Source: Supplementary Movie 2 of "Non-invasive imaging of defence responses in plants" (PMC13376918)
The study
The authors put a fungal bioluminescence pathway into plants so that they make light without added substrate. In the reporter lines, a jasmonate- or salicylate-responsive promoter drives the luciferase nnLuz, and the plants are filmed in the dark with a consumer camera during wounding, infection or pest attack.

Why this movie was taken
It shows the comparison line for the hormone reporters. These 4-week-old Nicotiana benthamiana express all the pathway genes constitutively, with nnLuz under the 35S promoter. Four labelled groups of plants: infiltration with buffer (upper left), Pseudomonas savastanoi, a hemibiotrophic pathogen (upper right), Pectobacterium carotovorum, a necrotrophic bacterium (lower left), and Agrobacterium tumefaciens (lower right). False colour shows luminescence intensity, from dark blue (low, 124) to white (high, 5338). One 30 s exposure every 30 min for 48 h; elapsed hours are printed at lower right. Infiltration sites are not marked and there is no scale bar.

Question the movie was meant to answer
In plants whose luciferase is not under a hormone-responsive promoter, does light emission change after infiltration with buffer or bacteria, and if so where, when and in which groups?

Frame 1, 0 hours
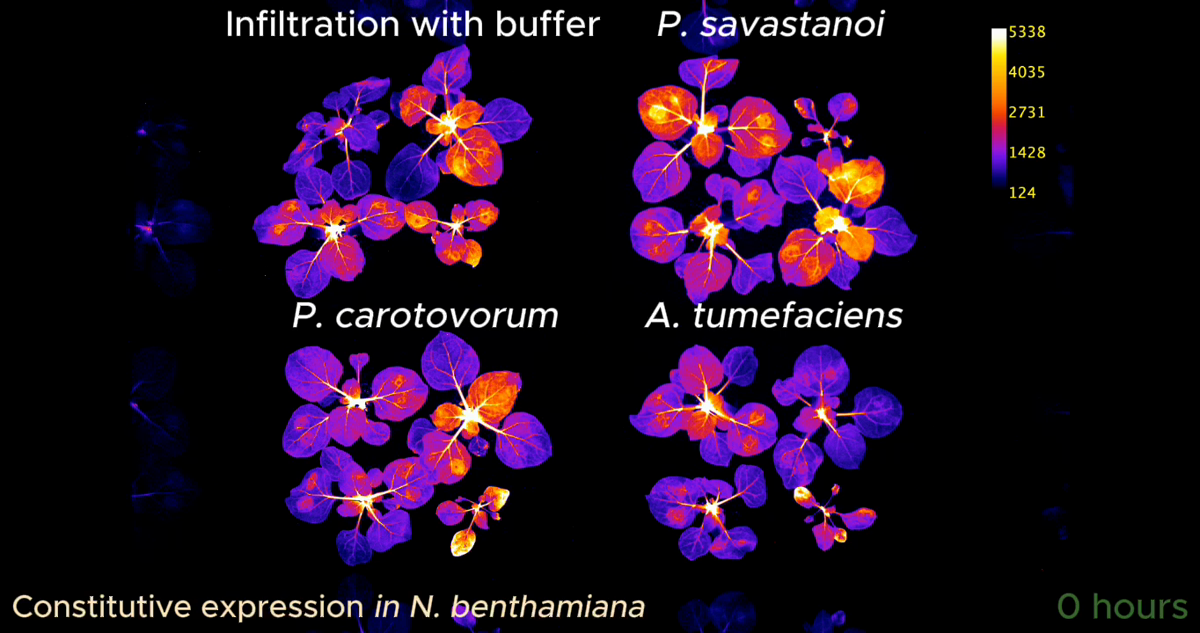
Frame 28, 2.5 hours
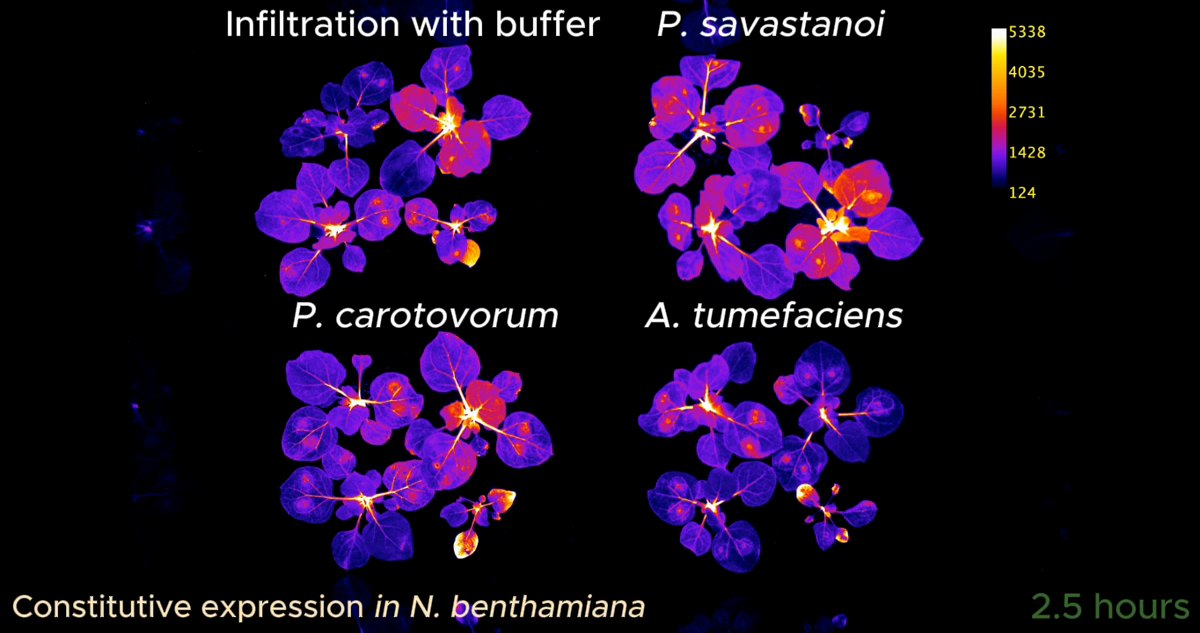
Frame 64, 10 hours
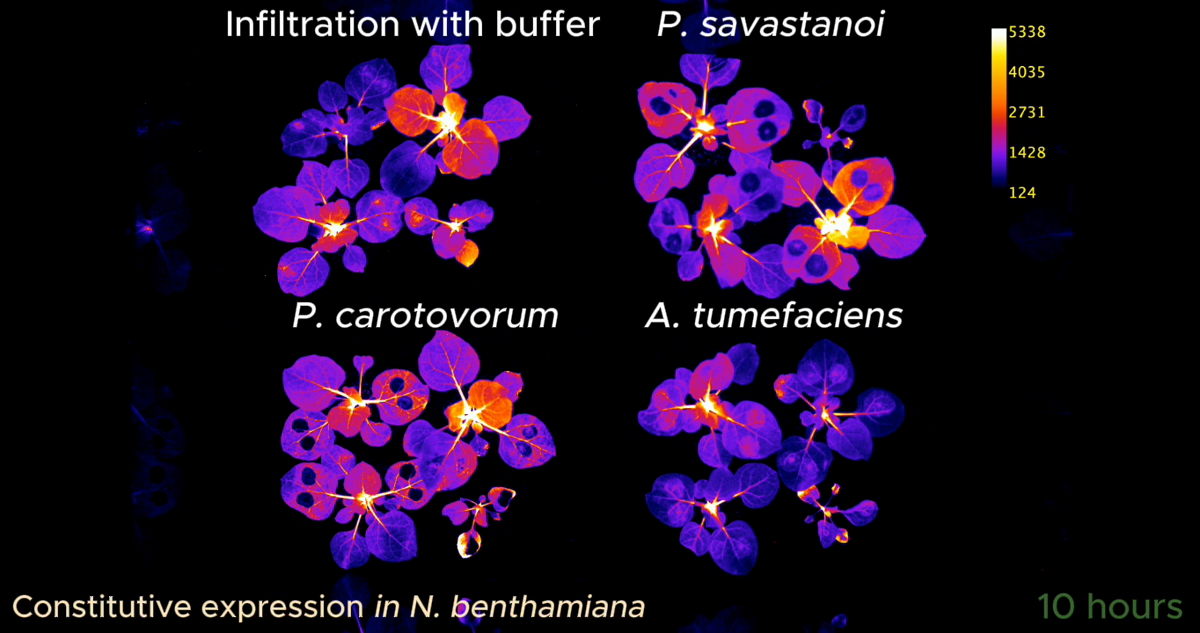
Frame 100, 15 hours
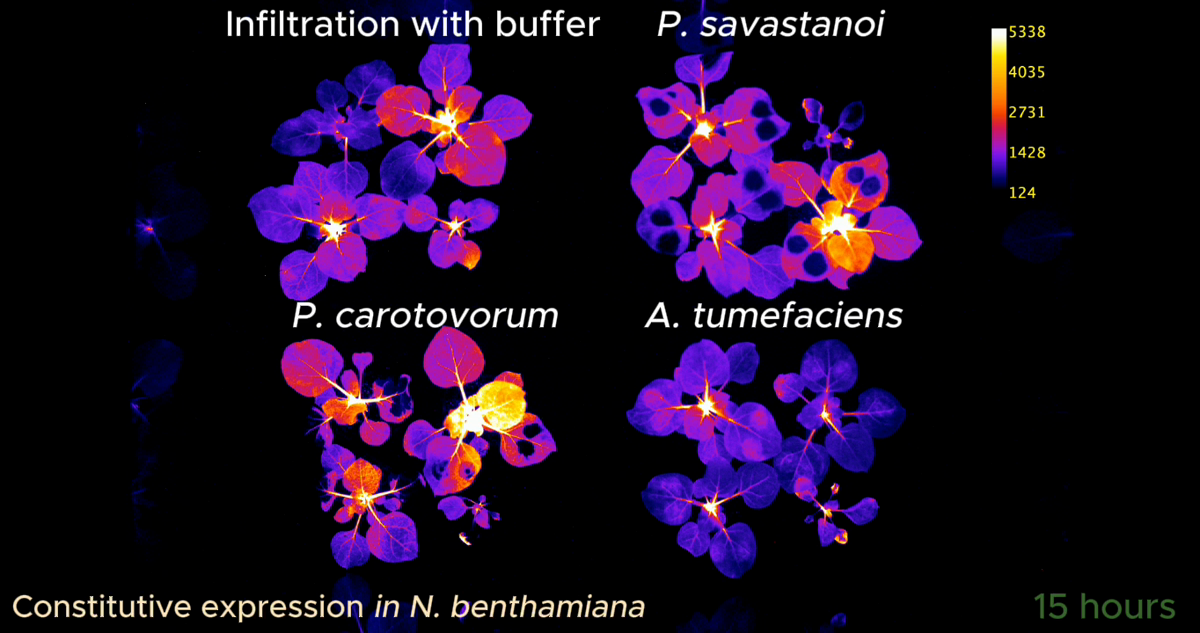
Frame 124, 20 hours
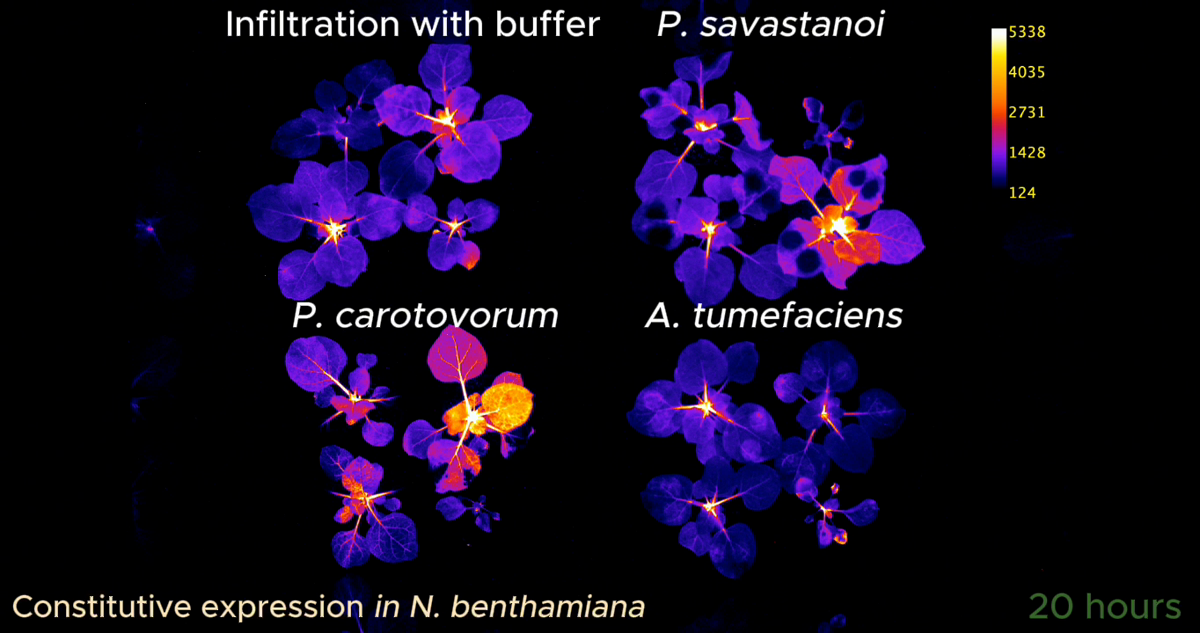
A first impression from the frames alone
Near-synchronous, whole-disc blackout of separate infiltrated patches. Seen: at frame 40 the patches still glow, at frame 48 they show mainly as dim outlined discs, and by frame 56 many patches on different leaves and plants are nearly lightless discs with sharp edges. They darken across the disc instead of growing outward from a point. One blade of the right-hand plant is delayed by hours. Established knowledge: Pectobacterium controls its wall-degrading enzymes by quorum sensing. Inference: the common onset could be the time when equal inocula cross a density threshold, with the late leaf holding a smaller dose. The plant light would then time the virulence switch.

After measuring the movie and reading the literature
Infected leaf patches go dark together
Leaf patches injected with either of two disease bacteria brighten and then fade over the following hours, most of the soft-rot patches nearly in step, which is most simply explained by the injected leaf cells dying and does not show that the bacteria sense their own numbers.

The test that the quorum-sensing reading needs, blackout time against dose or in a signalling mutant, cannot be made here: there is one inoculum and no bacterial count. What the movie can show is when each patch loses light.

These plants glow from a luciferase meant to be always on, so a dark patch says something about tissue health. In the Pectobacterium carotovorum group all 10 measured discs brighten and then go dark. Eight of 10, on four leaves of two plants, are in step: peak at 4.25 h, half of peak at 8.04 +/- 0.31 h. The other two, on one leaf of the right-hand plant, are about 2.5 h late, and with them the spread is 1.1 h. Another leaf of that plant is later and patchier. None of 9 buffer or 11 Agrobacterium sites went dark.

The first reader's picture needs three corrections. The change is a fade over about six hours: at frame 56 the eight discs keep 28-42% of their peak. The centre leads the outer disc in 7 of 8, by under an hour typically, and the edge then moves little in 6 of 8. And the P. savastanoi group also darkens: 11 of 11 measured discs reach half of peak, at 7.46 +/- 0.67 h. They are not identical: those discs are more spread, shallower, and by disc/ring ratio later (9.70 +/- 1.54 h), so I claim a shared time window and no order.

That comparison weakens the case for a Pectobacterium-specific switch. One suspension pushed into leaves once at the start would be expected to act at similar times. Published work offers a direct alternative: infiltrated N. benthamiana leaves begin to wilt consistently 5 h after P. carotovorum, its effector DspE kills leaf cells, and type III secretion mutants do not macerate. I infer confined host cell death or shutdown, then spreading collapse; the later stage is confounded by wilting. Against early death, a P. savastanoi disc in the salicylate line still glows at 10 h in Supplementary Fig. 14A. Quorum sensing is not excluded, since it can affect type III secretion in a relative.

The source paper pictures the dark discs at 10 h for both pathogens in Supplementary Fig. 12A; I found no description in the text, and the reply to reviewers says these plants showed no notable response. The practical point is modest: where this control goes dark, a low reporter signal may mean failing tissue. A vital stain with a dose series and a secretion mutant would settle the cause.

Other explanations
1. Quorum-sensing switch times the blackout (first reader). About 10% as main timer. For: wall-degrading enzymes are density-controlled, and in P. atrosepticum quorum sensing also affects type III secretion (PMC3376562); the 8 in-step P. carotovorum discs are tighter (SD 0.31 h) than P. savastanoi (0.67 h). Against: P. savastanoi, not a soft-rot pathogen, darkens in the same window; the decline starts soon after 4 h and is gradual; the disc stays mostly bounded for hours. The required tests (dose series, signal mutant, counts) cannot be done on this movie. The late leaf may reflect dose, leaf age, position or the plant.
2. Light fails while cells live (oxygen or substrate shortage, water-soaking). About 14%. For: light needs oxygen and metabolism (established knowledge), and the salicylate line can still glow at 10 h. Against: buffer alone does not darken sites; the tissue later collapses. It may be the first step of death.
3. Imaging artefact. About 1%. Discs were tracked with the leaf while adjacent tissue brightened (L1a ring about 810 to 1400), and controls in the same exposures stay lit.

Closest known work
PMC13376918 (source, opened): Supplementary Fig. 12A pictures the same dark discs; no time course or onset comparison.
PMC3670860 (nearest outside paper, opened): P. carotovorum WPP14 in N. benthamiana, consistent wilting onset at 5 h; DspE kills leaf cells; hrpL mutants do not macerate. Same host and inoculation; no autoluminescence or per-site timing. Left as new: only the half-hourly timing of light loss per disc and the side-by-side with P. savastanoi.
PMC4705309 (opened in passages): Dickeya dadantii in N. benthamiana; at high dose, maceration and death restricted to the infiltrated area; fluorescence and thermal imaging. Related bacterium, mostly daily images.
PMC3376562, PMC3678301 (opened in passages): reviews of density control of the enzymes; no plant light readout.
PMC9100583, PMC12382845: search results only, not read.

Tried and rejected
Printed clock as time base (2.5 h steps). First buffer and A. tumefaciens coordinates (misplaced or off-leaf, redone). First late-leaf coordinates (redone). Disc/ring as the only timer: the ring brightens on its own; it disagrees with raw half-time on which pathogen darkens first, so no order between the two is claimed. Disc radius after about 13 h (collapse, tracking loss). Not run: timing of discs in Movies 1 and 3, measurement of the small fourth plant and of the patchy leaf, one visible P. savastanoi disc. Not possible: dose against time. Literature searches for autoluminescent plants with soft-rot infection gave nothing beyond the source.

